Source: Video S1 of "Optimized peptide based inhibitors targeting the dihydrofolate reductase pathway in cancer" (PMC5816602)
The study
The authors design short peptides to fit the active site of human dihydrofolate reductase (DHFR), an enzyme needed to make DNA building blocks, and test whether they affect the enzyme and cultured A549 human lung adenocarcinoma cells.

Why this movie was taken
It is the untreated control for a companion movie of cells given one peptide (peptide 2, 100 µg/ml). A549 cells were seeded in 96-well plates, left to attach overnight, then filmed in an Incucyte ZOOM live-cell imager. No peptide was added. The medium contains 1 µg/ml propidium iodide, a red dye that enters cells whose membrane has lost integrity and so marks dead cells; the grey image shows the cells by transmitted light. Single panel, field 1.40 x 1.00 mm, scale bar 300 µm. The supplement says one image per hour for 44 h, but the printed clock runs from day 0, 0:00 to day 2, 3:10 (about 51 h).

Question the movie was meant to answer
Without peptide, how do the area covered by cells, their appearance and the number of dye-positive cells behave over about two days?

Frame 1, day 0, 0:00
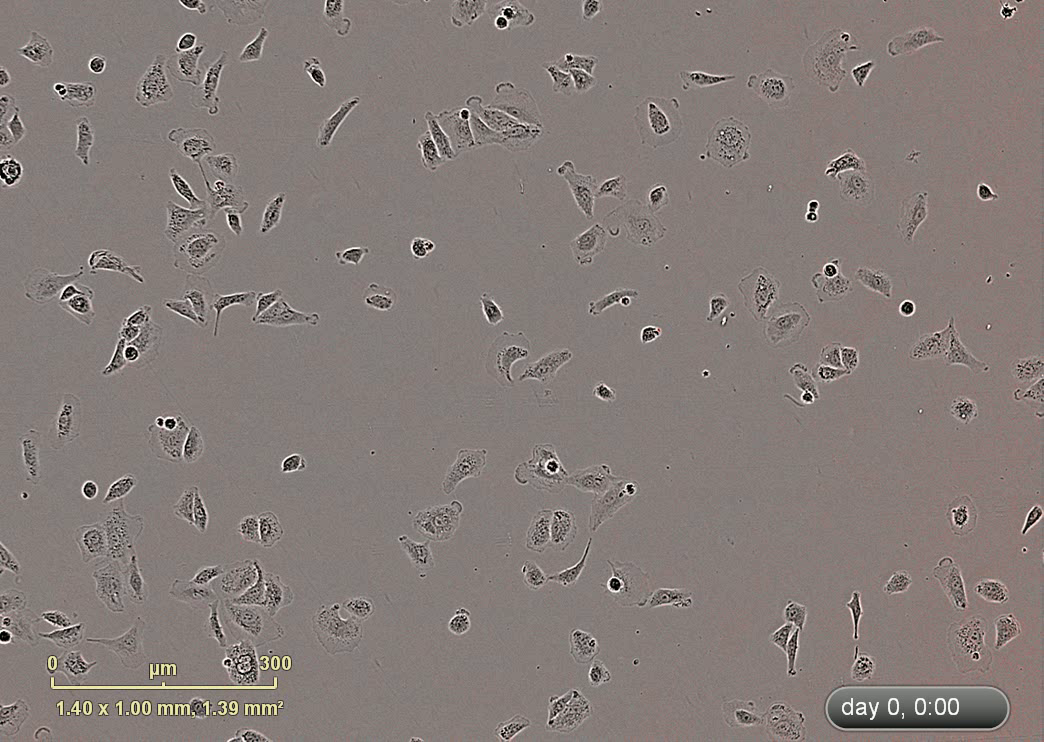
These A549 cells are adherent lung adenocarcinoma cells that grip the plastic through integrin-based adhesions, crawl by pushing out actin-rich lamellipodia, and round up to divide, roughly once a day in other cultures. Each S phase needs thymidylate and purines. DHFR supports both by regenerating tetrahydrofolate, so blocking it would be expected to stall DNA synthesis before it kills. With no peptide here, DHFR should be working normally, and the movie sets the baseline of growth and spontaneous death against which peptide 2 is judged. Propidium iodide is kept out by intact membranes and fluoresces on binding nucleic acids, so it reports only late, membrane-permeable death.

After overnight attachment, the population is sparse and mostly well anchored. Many cells are flat, with thin lamellae around a granular centre; others are spindle-shaped or polarized with a trailing tail, a shape typical of migrating cells. Pairs and small islands share borders and may be sister cells or cells that met while crawling. Most of the substrate is free, so crowding should not yet limit growth. Scattered compact, refractile cells could be mitotic, poorly attached or dying, which one frame cannot resolve. No cell is clearly propidium iodide-positive, so membrane integrity appears largely preserved; the faint diffuse tint near one edge is probably background.

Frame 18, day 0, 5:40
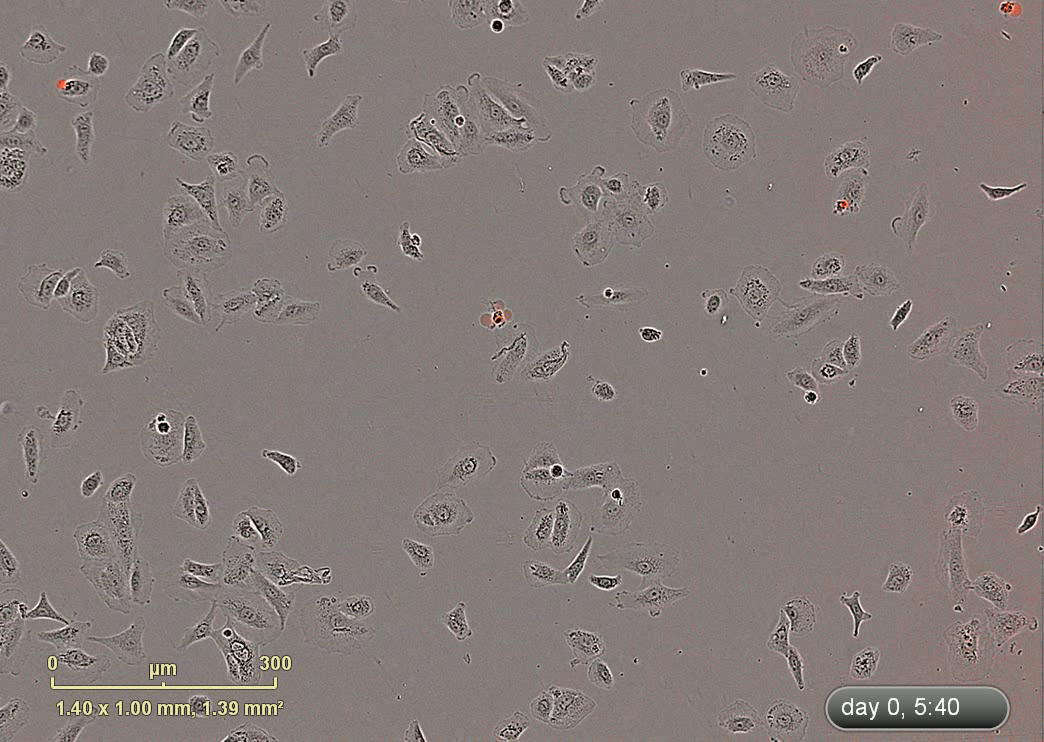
The attached cells keep spreading and crawling while a few die. Many lamellae are broader, and cells shuffle within islands, making and breaking contacts, probably through continued actin protrusion and adhesion turnover. Covered area rises from about 21% to 28% of the field; cell number has not clearly risen, so the gain comes mainly from flattening.

The compact cells noted earlier now resolve into different fates. One on the sparse right side stays round for about an hour, starts to elongate near 1:20 and is a spindle by 3:40, so it was viable. Another, in a left-hand island, is round until 2:00 and gives way to two flat, side-by-side cells, consistent with division, although spreading over neighbours could look similar. On the right, a drifting cluster of compact bodies sticks to a flat cell by 2:00 and takes up propidium iodide from about 2:40, while the cell carrying it stays spread: the dye marks a dead cell's remains, not their carrier.

One central death can be followed: a spindle-shaped cell is a sphere by 0:40, stays round until 3:20, turns irregular at 3:40, and by 5:40 abruptly carries round, dye-filled blisters. That order suggests apoptosis followed by membrane failure, possibly after a failed mitosis. With four positive sites, spontaneous death is low but real without peptide.

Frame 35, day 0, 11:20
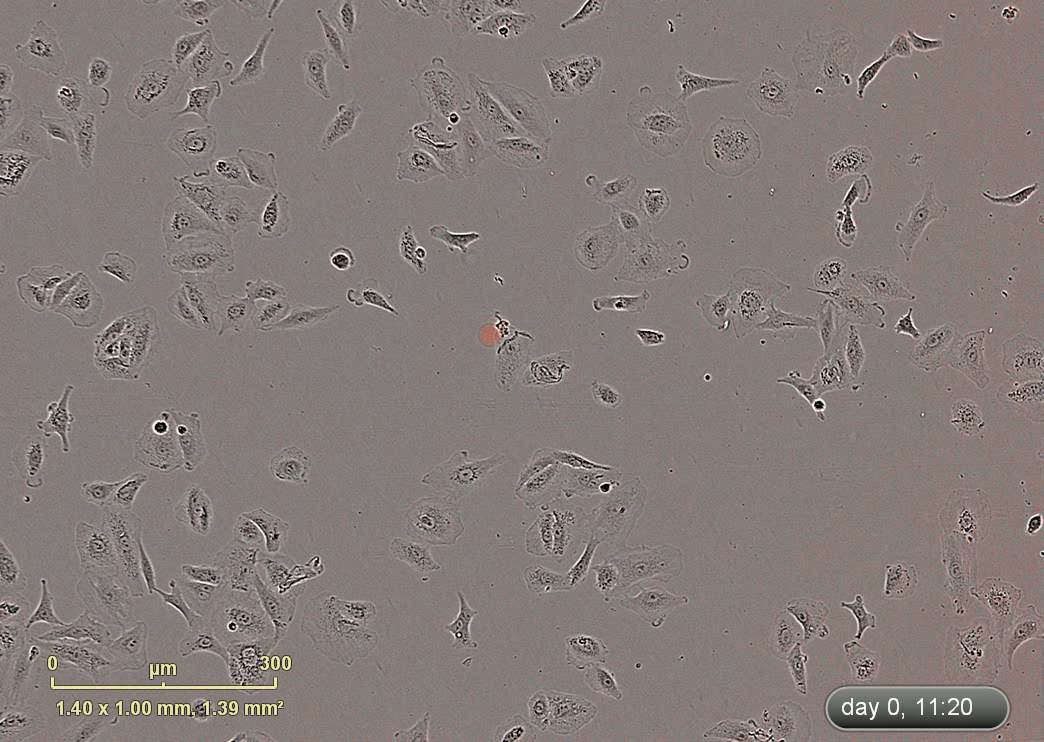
Proliferation now clearly contributes to growth: at least four cells appear to divide. In the upper-central island, a flat cell contracts at 7:00, is a sphere at 7:20 and a compact, joined pair at 7:40. By 8:40 its daughters are spreading with a thin bridge between them, and by 9:20 one is crawling away. A right-hand cell leaves a bridged pair at 9:20 that flattens within an hour. Actomyosin-driven rounding and cytokinesis, then adhesion rebuilding, would explain this speed. These cells presumably have enough nucleotides for S phase, though some may have replicated their DNA before filming.

A long-rounded cell in the lower-central island also respreads after 8:40, so rounding alone does not mean death.

Propidium iodide remains obvious only at the central corpse, where it moves from the blistered body into a diffuse, swollen one, probably a ruptured bleb holding nucleic acid. At the right-hand site the signal of the stuck remains fades, and the cell carrying them contracts at 10:00, is a compact pair by 10:40 and has two elongating daughters by 11:20, so bearing a corpse did not stop it dividing. Because signals disappear, momentary counts underestimate cumulative death.

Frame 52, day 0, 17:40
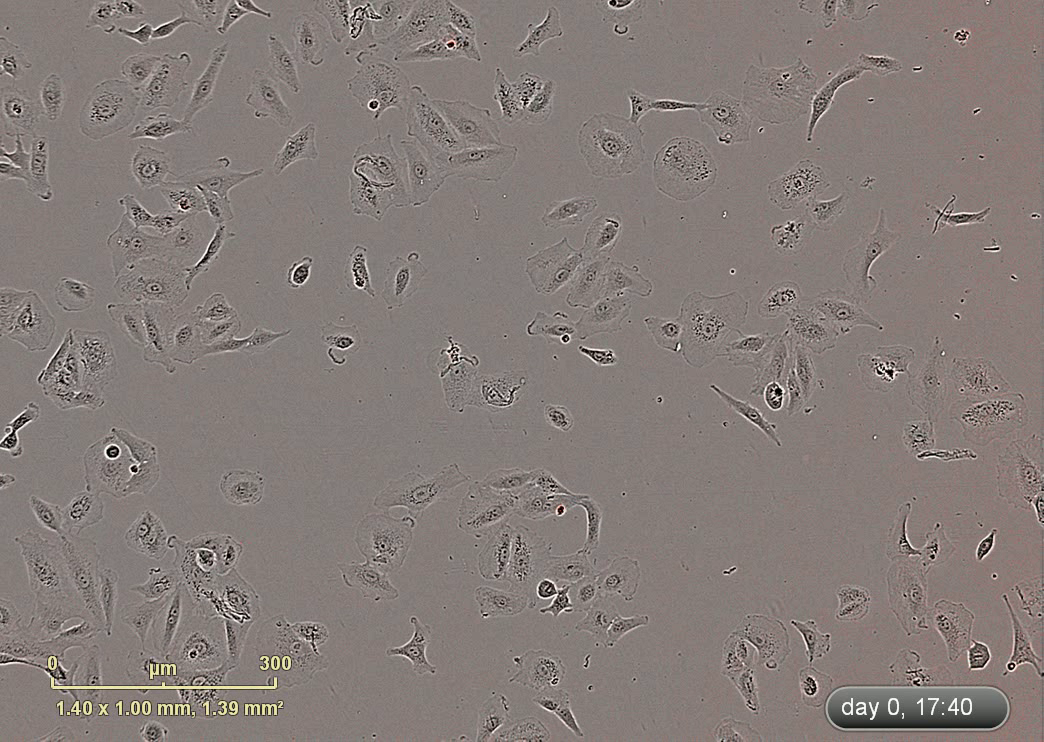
The untreated cells keep cycling, and divisions now appear in several islands, with a cluster of at least four joined pairs between 15:00 and 15:20: two in the left-hand islands and two beside the lower-central one. In one left-hand island, two rounded, touching cells appear by 15:00 and have flattened back among their neighbours by 16:00. On the sparse right side, a compact pair at 16:00 has spread into two polarized cells by 17:40. This points to a working mitotic machinery and rapid adhesion rebuilding, and makes an S-phase block increasingly unlikely. Open substrate still separates the islands, so contact is probably not yet restraining growth.

Membrane failure lags behind rounding. Two small, compact bodies, in the top and lower-central islands, were dye-free at 11:20 and take up propidium iodide from about 17:00; they are probably apoptotic remnants undergoing secondary necrosis. Another round body on a left-hand pair still excludes dye. The central corpse's diffuse signal is gone by 15:00, presumably as its nucleic acid degraded or dispersed. A left-central cell, round for hours, begins spreading after 15:20 and is elongating, so it has survived.

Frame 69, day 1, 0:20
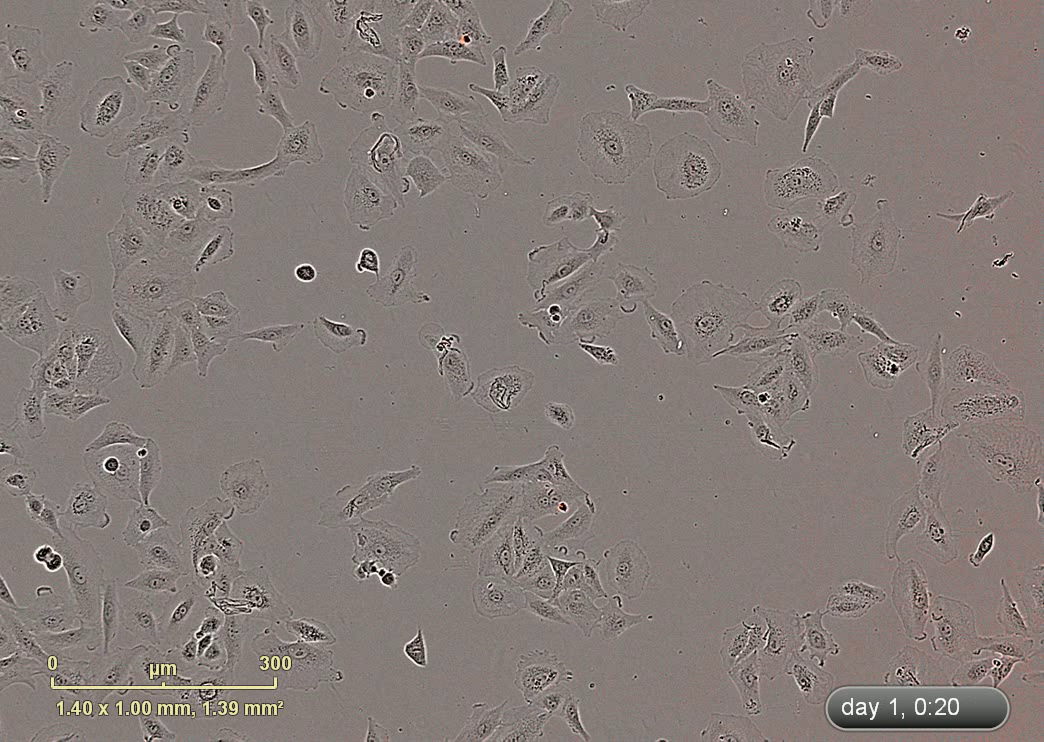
The untreated population is still proliferating, and divisions now outpace visible death. In the left-hand islands, a joined pair at 22:00 has flattened by 23:10. A rounded cell at the left margin at 23:10 has become two joined daughters by 0:20. Above the lower-central island, a flat cell becomes a compact, two-lobed pair at 19:40, and two elongated cells lie side by side there later. Because G2 typically lasts only a few hours, these late dividers probably completed much of S phase during filming. That eases the earlier caveat about pre-replicated DNA and fits a nucleotide supply adequate for replication.

Not every division is bipolar. A very large, flat cell in the lower left balls up by 23:10, splits into several lobes at 23:40 and leaves at least three spreading cells by 0:20. A multipolar spindle would explain this; in other cancer cells such divisions follow polyploidy or extra centrosomes (PMC6721694).

The left-central survivor fully respreads, then becomes a smooth sphere by 0:20, probably entering mitosis. Left of the lower-central island, a flat cell contracts at 0:00 into two joined, dye-free bodies by 0:20, probably another division. Propidium iodide persists in the two small bodies in the top and lower-central islands, with no clear new positive cell.

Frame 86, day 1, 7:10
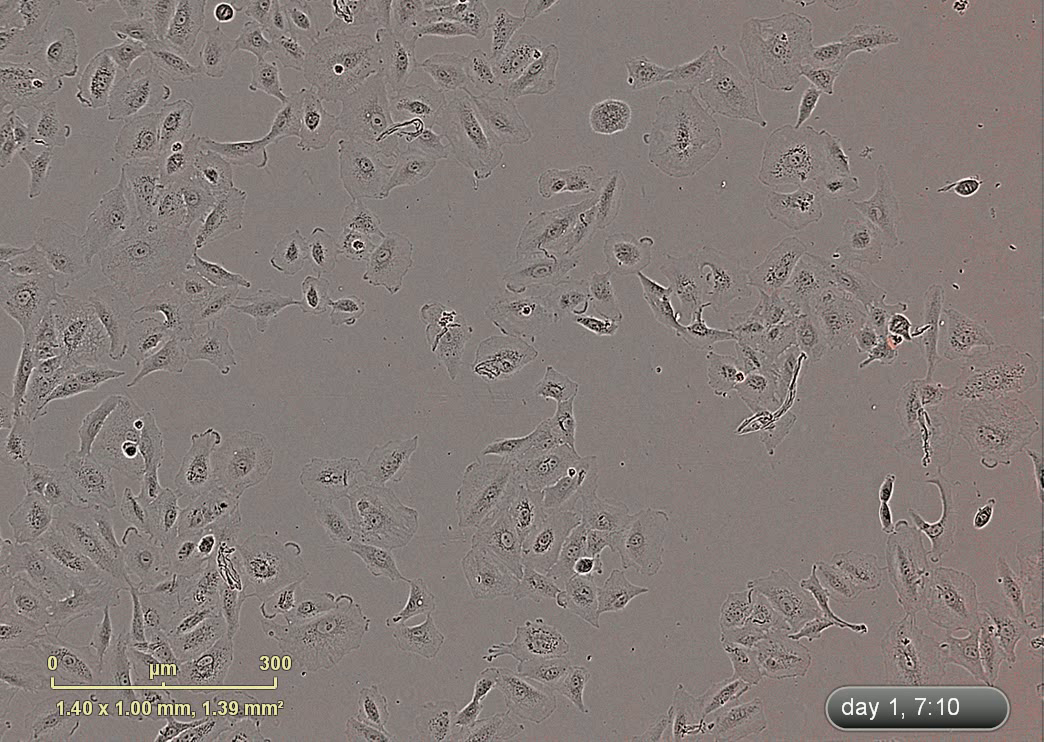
Divisions keep outpacing visible death, and the left-central survivor settles its own fate: the sphere seen at 0:20 becomes a bridged pair by 1:40 and two separate cells by 2:40. Its earlier rounding was therefore not terminal. A spread neighbour becomes a compact pair by 2:40 and separates over the next two hours. The joined bodies left of the lower-central island spread from 0:40, confirming division. In the left-hand island, a rounded cell with a bright-dark band, possibly aligned or separating chromosomes, gives way to flat cells by 3:40. Continued entry into mitosis more than a day after filming began fits sustained nucleotide supply, though DHFR itself is not measured.

A second large, flat cell divides abnormally: in the right-central region it is a big sphere at 5:40 and three spreading cells by 6:00, as a tripolar spindle would produce. Another, in the upper-central region, has contracted into a disc by 7:10, perhaps preparing to divide.

Propidium iodide turns over slowly. A dark body on cells in the right-central island turns positive by 3:10 and is fading by 7:10, and a smaller one nearby is weakly positive from 5:40 to 6:40. The lower-central remnant loses its signal by 2:20, whereas the top one brightens and persists. Spontaneous death remains sporadic. The round bodies on the left-hand flat cell still exclude dye.

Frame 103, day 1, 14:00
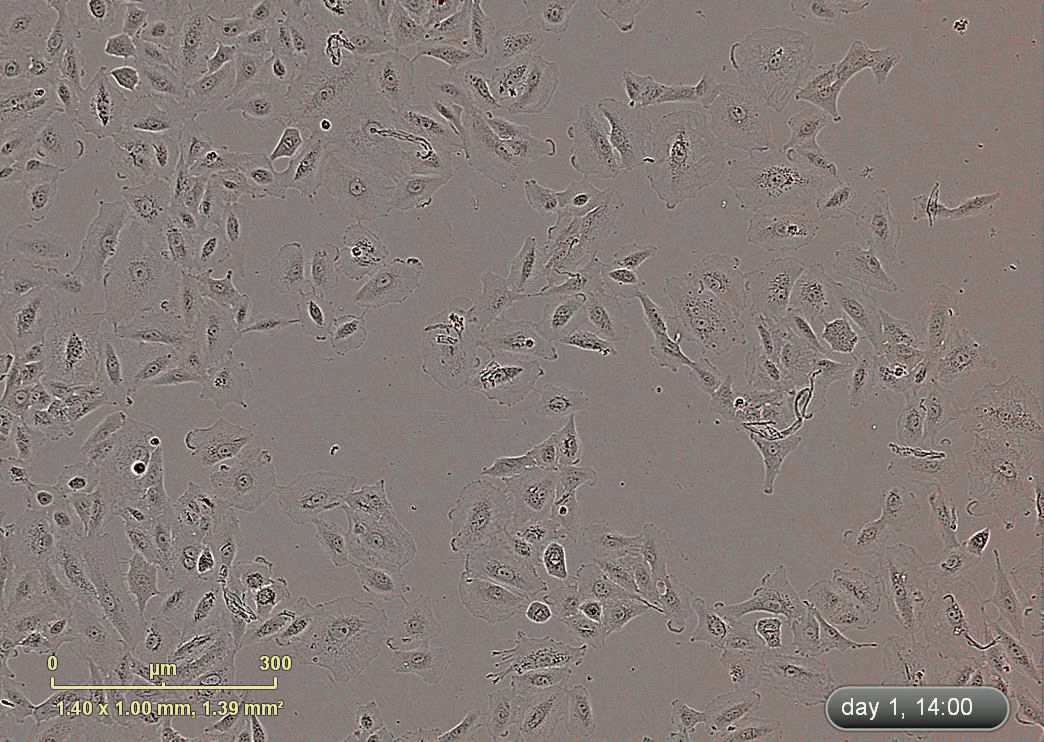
The untreated population keeps cycling, and the upper-central disc seen at 7:10 was indeed a cell entering mitosis: by 8:00 it has become two joined daughters, which then flatten side by side. In the lower left, two compact cells at 9:40, one near the left margin, each become a joined pair by 10:00 and flatten within about an hour. A large flat cell there balls up by 12:40 and has become two round, touching cells by 14:00. Cells thus still detach, divide and re-adhere within a few hours, even where neighbours touch. Many cells in the left-hand islands now look smaller and tightly packed, probably because divisions share out limited space, whereas cells facing the central gap remain broad.

Death stays rare. The right-central propidium iodide signal is gone by about 8:20, and the small top-edge remnant, positive since day 0, weakens without a clear new positive cell. The larger dye-free body on the left-hand flat cell is not inert: it resolves into two similar touching spheres between 10:00 and 12:20, and by 12:40 only one is still round. A slow division, or two stacked round cells sliding apart, would both fit; either way membrane integrity is preserved.

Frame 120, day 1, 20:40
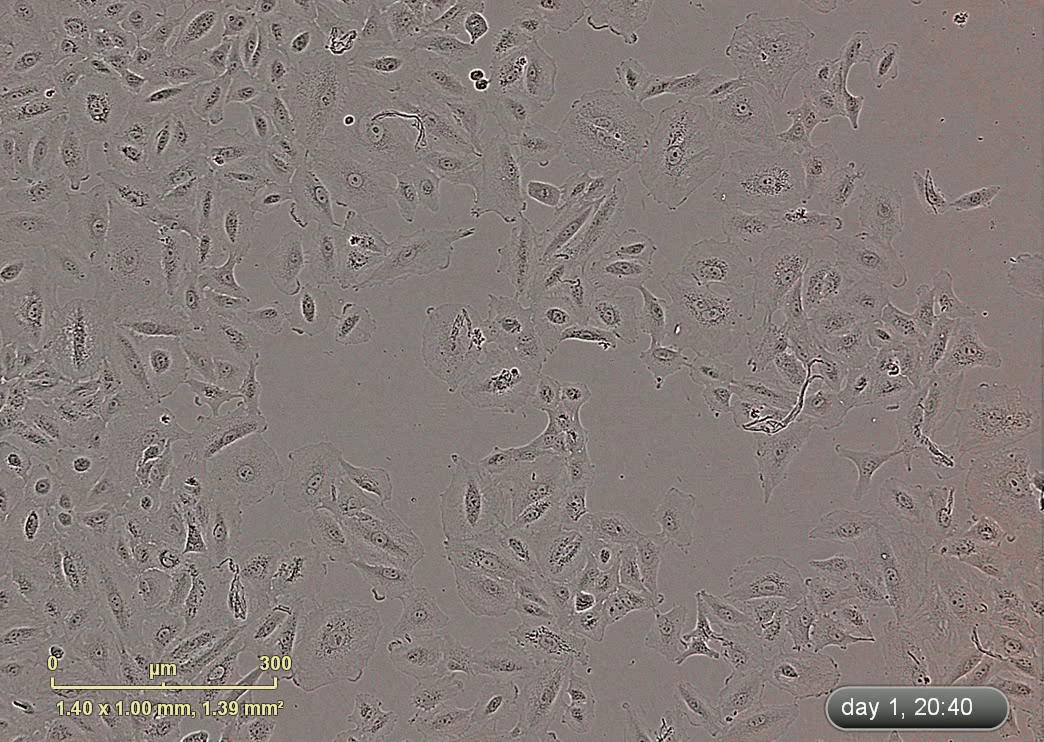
The untreated cells are still dividing and closing up the free surface, now through cell addition, spreading and migration together; coverage reaches about three-quarters of the field. The round pair in the lower left has flattened by 15:10. At the left margin, one compact pair at 15:10 flattens within about an hour, and another at 19:40 has flattened by 20:40. In the upper-central region, a flat cell contracts at 20:20 and is two touching round bodies at 20:40, probably a new division. The lower- and upper-central islands now meet through a column of small cells, while the left-central gap stays open.

The round body left on the left-hand flat cell proves to be a living, adhesive cell: it elongates at 18:20 and becomes irregular and flatter by 20:40, so it re-adhered after many hours. The smaller one stays compact. Just below them, one of two round neighbours also spreads, so prolonged rounding here often reflects weak adhesion or delayed recovery rather than death. No clear new propidium iodide-positive cell appears, so late, membrane-permeable death remains rare even as crowding rises.

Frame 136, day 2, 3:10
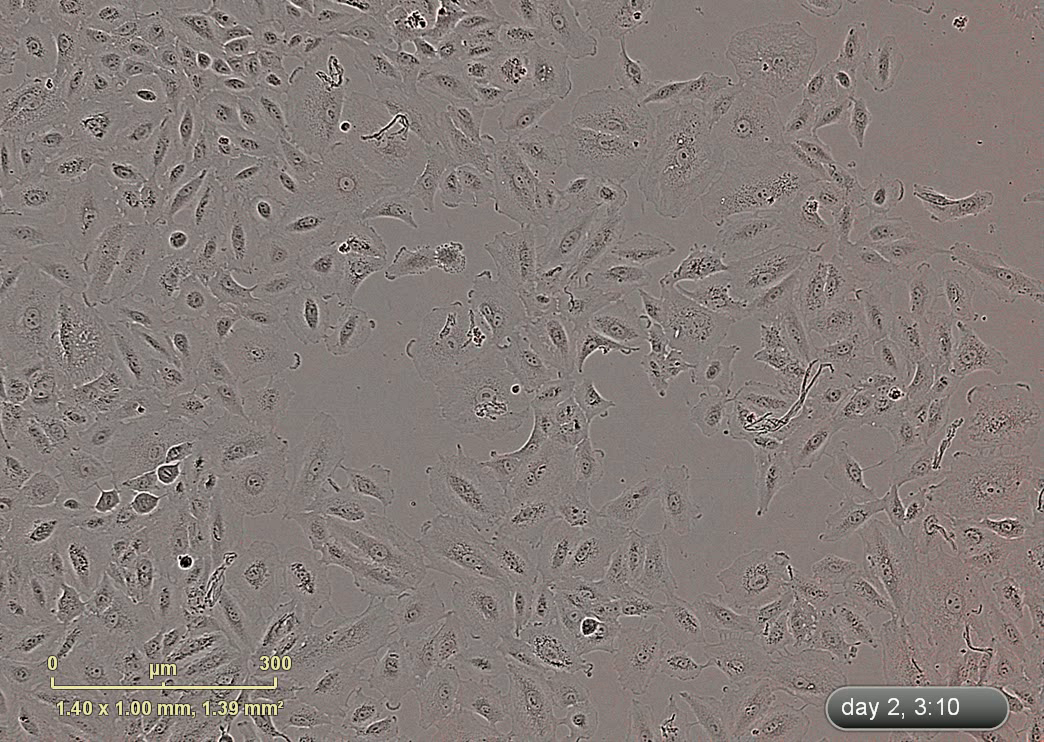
The untreated cells are still dividing and filling space at the end of the recording. The two touching upper-central bodies are joined, spreading daughters by 21:10, confirming division. Compact pairs left of the central gap at 0:00 and in the top-left sheet at 1:10 have also flattened within about an hour. In the right-central region, a very large flat cell rounds into a sphere by 23:10, splits into three lobes at 0:00 and shows three spreading daughters at 0:20, a third multipolar division. The border between two of them is hard to see by 2:20, so they may have failed to separate fully.

One crowded lower-left cell follows a different course: spread until 23:40, it blebs vigorously from 0:00 to about 2:40, then collapses into a dense sphere by 3:10 without clear propidium iodide uptake. Early apoptosis with an intact membrane is likely. Nearby, three neighbouring cells contract abruptly at 3:10; division, blebbing or retraction cannot be told apart. A lower-central cell stays round for about five hours, its fate unresolved.

Cells now bridge the lower islands, leaving smaller central gaps, and cover about four-fifths of the field. This control thus combines sustained proliferation and rising coverage with sporadic death, which dye-positive counts alone understate.

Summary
Untreated A549 cells turn a sparse, attached population into a nearly continuous sheet by crawling, spreading, dividing and re-adhering. During the first hours (day 0, 0:00-5:40), coverage rises mainly because cells flatten. From about 7:00, cells round up, split into bridged pairs and usually flatten again within one to a few hours, probably through actomyosin contraction followed by rebuilt adhesions. Divisions continue past day 1, 0:20 and into day 2, so cells still enter mitosis long after filming began. This fits a nucleotide supply adequate for S phase, although DHFR activity is not measured. At least three very large, flat cells instead split into three or more. The left-hand islands merge first, and their cells become smaller and tightly packed by day 1, 14:00. By day 2, 3:10, cells bridge most islands and leave only a few gaps. Death is sporadic: some cells or their remains later admit propidium iodide, whereas several long-rounded cells respread or divide.

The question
Without peptide, covered area rises from roughly a fifth to about four-fifths of the field: near 21% at day 0, 0:00, 28% at 5:40, 45% at day 1, 0:20, 65% at 14:00 and just over 80% at day 2, 3:10. Cells change from isolated, spread or spindle-shaped to a crowded sheet with many smaller cells. Dye-positive sites stay few and show no sustained rise: about four at day 0, 5:40, one obvious corpse at 11:20, two small bodies from 17:40 to day 1, 0:20, two or three between 3:10 and 7:10, then one fading remnant at the top edge and none clear at day 2, 3:10. About eight distinct sites appear in all. The movie answers clearly on coverage and appearance (compare day 0, 0:00, day 1, 14:00 and day 2, 3:10), but partly on death, because signals fade, early apoptosis excludes dye and right-edge background hides weak signal. It cannot show the peptide's effect.

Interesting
1. Some very large, flat cells divide into three or more: in the lower left at day 0, 23:40, and in the right-central region at day 1, 6:00 and day 2, 0:00. Others divide in two, and one in the sparse upper right is not seen to divide throughout. Polyploidy with extra centrosomes is a likely cause; in other cancer cells polyploidy promotes multipolar division (PMC6721694). Confidence is high for the three-way splits, low for cause. Spindle, centrosome and nuclear reporters with DNA content would test it.

2. Some rounded cells stay viable for many hours, then respread or divide; one on a left-hand flat cell flattens only after day 1, 18:20. Delayed adhesion may therefore mimic death. I am fairly confident of the recovery, less of its cause. Caspase and mitotic reporters, with varied matrix coating, would separate the explanations.

3. Dark, curved strands on cells come from the medium: one floats free at day 0, 1:40 and lies on a central cell by 2:00; another arrives at 3:40 and its neighbour carries a strand by 4:00, later coiled over it. Crawling cells may thus gather fibres without obvious harm. Confidence is high that they are external, low on identity. Matrix and cellulose stains, plus tracked beads, could identify them.

